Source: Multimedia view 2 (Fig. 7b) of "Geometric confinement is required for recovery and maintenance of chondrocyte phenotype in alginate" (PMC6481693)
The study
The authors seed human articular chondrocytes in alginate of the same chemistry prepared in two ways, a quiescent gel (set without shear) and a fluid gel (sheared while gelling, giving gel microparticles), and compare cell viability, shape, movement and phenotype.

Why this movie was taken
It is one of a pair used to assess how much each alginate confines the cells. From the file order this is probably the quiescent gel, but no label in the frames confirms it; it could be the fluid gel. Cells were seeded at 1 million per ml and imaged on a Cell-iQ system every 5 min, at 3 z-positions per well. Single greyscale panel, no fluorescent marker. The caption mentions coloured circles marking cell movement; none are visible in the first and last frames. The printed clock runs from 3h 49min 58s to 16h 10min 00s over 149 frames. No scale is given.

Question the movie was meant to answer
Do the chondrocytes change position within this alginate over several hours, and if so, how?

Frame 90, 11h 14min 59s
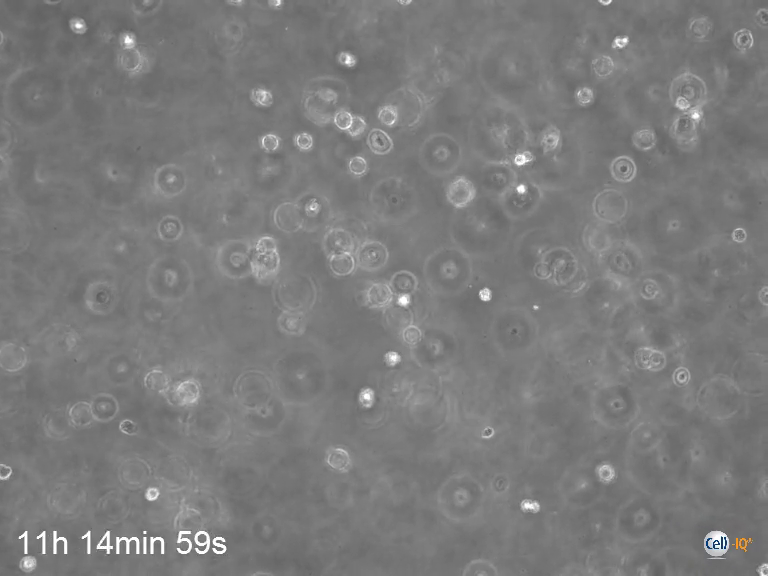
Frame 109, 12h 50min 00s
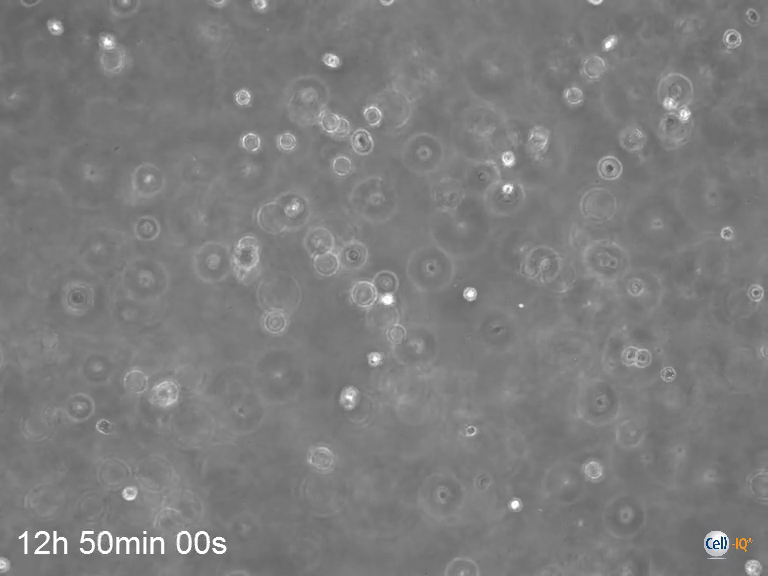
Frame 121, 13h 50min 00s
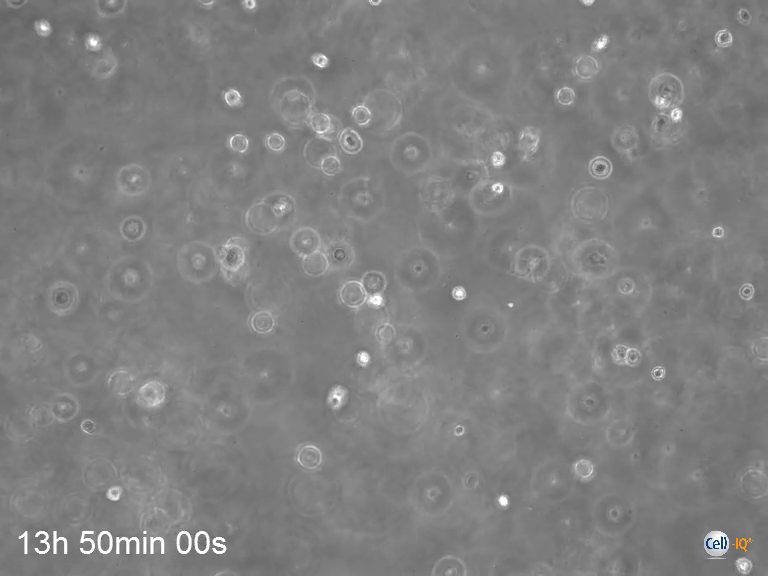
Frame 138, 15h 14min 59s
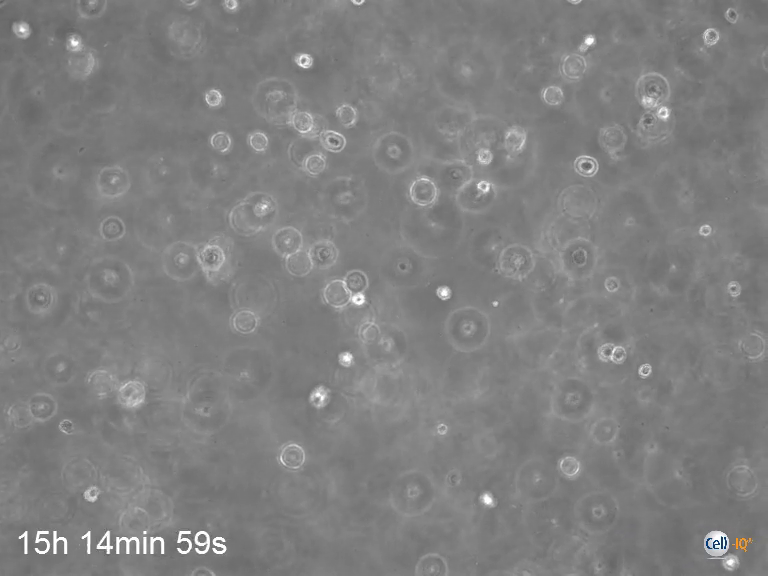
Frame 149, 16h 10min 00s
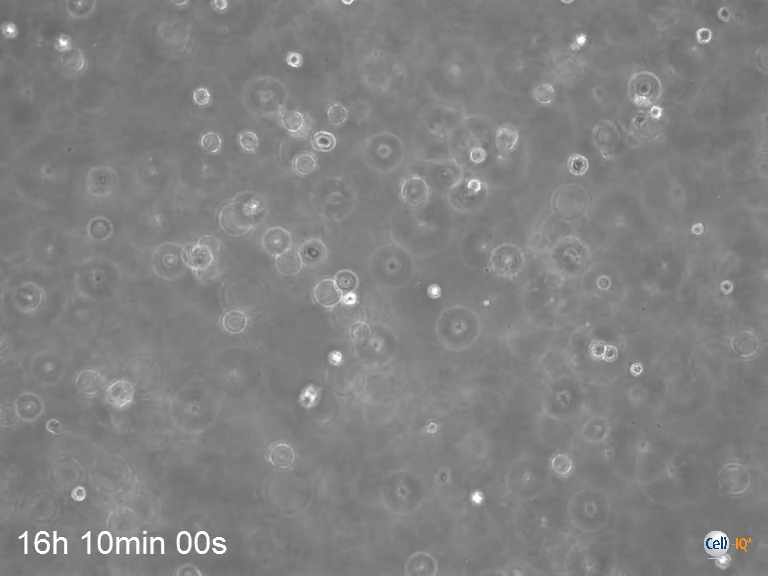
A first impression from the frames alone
A cell that fades to a ghost returns as a crisp ring in the same pocket. Frames show the thick bright halo lost between 10h30 and 10h50, a granular body, a barely visible ghost around 12h50-13h50, then a crisp circular rim by 14h45 that lasts to 16h10. Its position follows its neighbours. The interior stays pale, so optical density does not return with the outline. Near disappearance would normally be scored as lysis, so a single-time-point shape or viability count could misclassify such cells. Inference: either a smoothed, permeabilised balloon or a living cell whose blebs retracted. These have opposite meanings for viability in the gel.

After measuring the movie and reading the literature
A gel-trapped cell fades, then reappears as a ring
Over about four hours one bright cartilage cell in a gel turns grainy, almost vanishes and reappears as a clean round outline, and two other cells do much the same at other times; the cells may have swollen and lost their contents, but the movie cannot show whether they died.

What cannot be tested comes first: there is no death dye, no dry-mass measure and no second z-plane, so the cause of this sequence, and whether the cell died, stays open.

The observation itself is real. The large bright cell right of centre keeps high contrast until frame 81, turns ragged by frames 84-86 and loses half its contrast in 20 minutes. It is a near-invisible patch at frames 110-115 and re-emerges as a crisp circle between 126 and 133, then slowly weakens. A whole-field focus or exposure change fails as an explanation: 42 other features stayed at a median of 0.99 of their contrast during the loss and 38 at 1.00 during the return. Compression froze texture in the ghost phase and may deepen it.

It is not unique in this movie. A search over 71 eligible tracks flagged four events. Three are bright cells losing contrast, at frames 34, 49 and 82, and all three later show a ring; the fourth is a flicker. In the fluid-gel movie, none of five flagged fades returned, though cells there sink and drift.

Several results speak against a simple death story. A pale interior does not show lost density: fluid-gel cells, which the paper says also move downwards, go from bright to donut to grainy to pale ring. Cells A and C in the main movie go through similar looks more gradually. A cell that is already a ring at frame 9 fades and returns faintly, early, when focus drift is fast. Slow focus drift also continues later. Rim growth from about 9.5 to 12.5 px may be swelling or defocus. Mean light recovers to about two thirds.

What focus does not easily explain is the ragged break-up in two of the three cells and the target's deep dip and return while neighbours hold still. My best reading is disruption with swelling and loss of contents, the remains then smoothing into a sphere (about 0.5). Focus passage is about 0.3 and a living cell that blebs and recovers about 0.15.

The paper (PMC6481693) used the movies for two-dimensional tracking. Fig. 7B identifies this movie as the quiescent gel and includes a ghost-phase still without comment; Figs 3 and 4 show live stain, not this sequence. Sudden loss of optical mass with swelling is known in lytic death (PMC6994697); related swelling is in PMC5682879 and PMC3083409. What is left as new is the slow ghost-then-ring course in alginate, in three cells of one movie.

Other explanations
1) Focus passage by the cell's own z movement or continuing gel drift, about 0.3. For: bright, donut, pale ring is an ordinary through-focus series here; A and C pass it more gradually; sinking fluid-gel cells show it; the frame-9 cell dips and returns; N7's ring still shrinks from about 12 px at frames 70-100 to 8-10 at 140-149, so z drift is not zero. Against: neighbours unchanged in both windows, ragged break-up in T and B, and 0 of 5 fluid-gel fades return.
2) Living cell that blebs and then smooths again, about 0.15. For: roughness would destroy a ring and rounding restore it. Against: hours-long ghost, bright look never returns.
3) Codec or global exposure as the whole cause, about 0.03: neighbours unchanged. Codec may still deepen the ghost phase.
4) Another cell moving into the place, about 0.02: the outline emerges around the same centre.

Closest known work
Nearest: PMC6994697 (opened, passages), quantitative phase imaging of lytic death: swelling, membrane rupture, steep loss of cell mass. Same: sudden loss of phase signal. Differs: 2D prostate lines under drug, with dyes; no ghost-then-ring return in the passages read. Left as new: only the hours-long ghost and the later ring in an alginate gel, cause untested.
PMC5682879 (opened, passages): pyroptotic macrophages permeabilise, stop moving and swell before lysis. Differs: toxin, fluorescence, 2D.
PMC3083409 (opened, passages): Irvalec causes swelling, blebs and giant vesicles by phase-contrast video. Differs: drug-induced, within minutes, 2D tumour cells.
PMC10657445 (abstract only): swelling-activated NINJ1 in membrane permeabilisation.
Searches on chondrocyte death in alginate and on ballooned corpses found no matching time-lapse.

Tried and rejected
Global focus, exposure or keyframe step: rejected, 42 and 38 tracked features stay near x1.0. Pale interior as proof of low density: rejected. Rim growth as proof of swelling: not separable from defocus. Automatic rim radius in bright and ghost phases fails (sticks at 3 px), so not used there. N1-N5 and N8 tracks jump in places, weak evidence. Event F (109) is a flicker, not a case. All 6 extra looser-threshold main events except F, and 5 fluid events, were then viewed: none is another bright-cell abrupt loss with a strong return in the main movie, but the frame-9 cell dips and returns faintly, which counts against my reading.

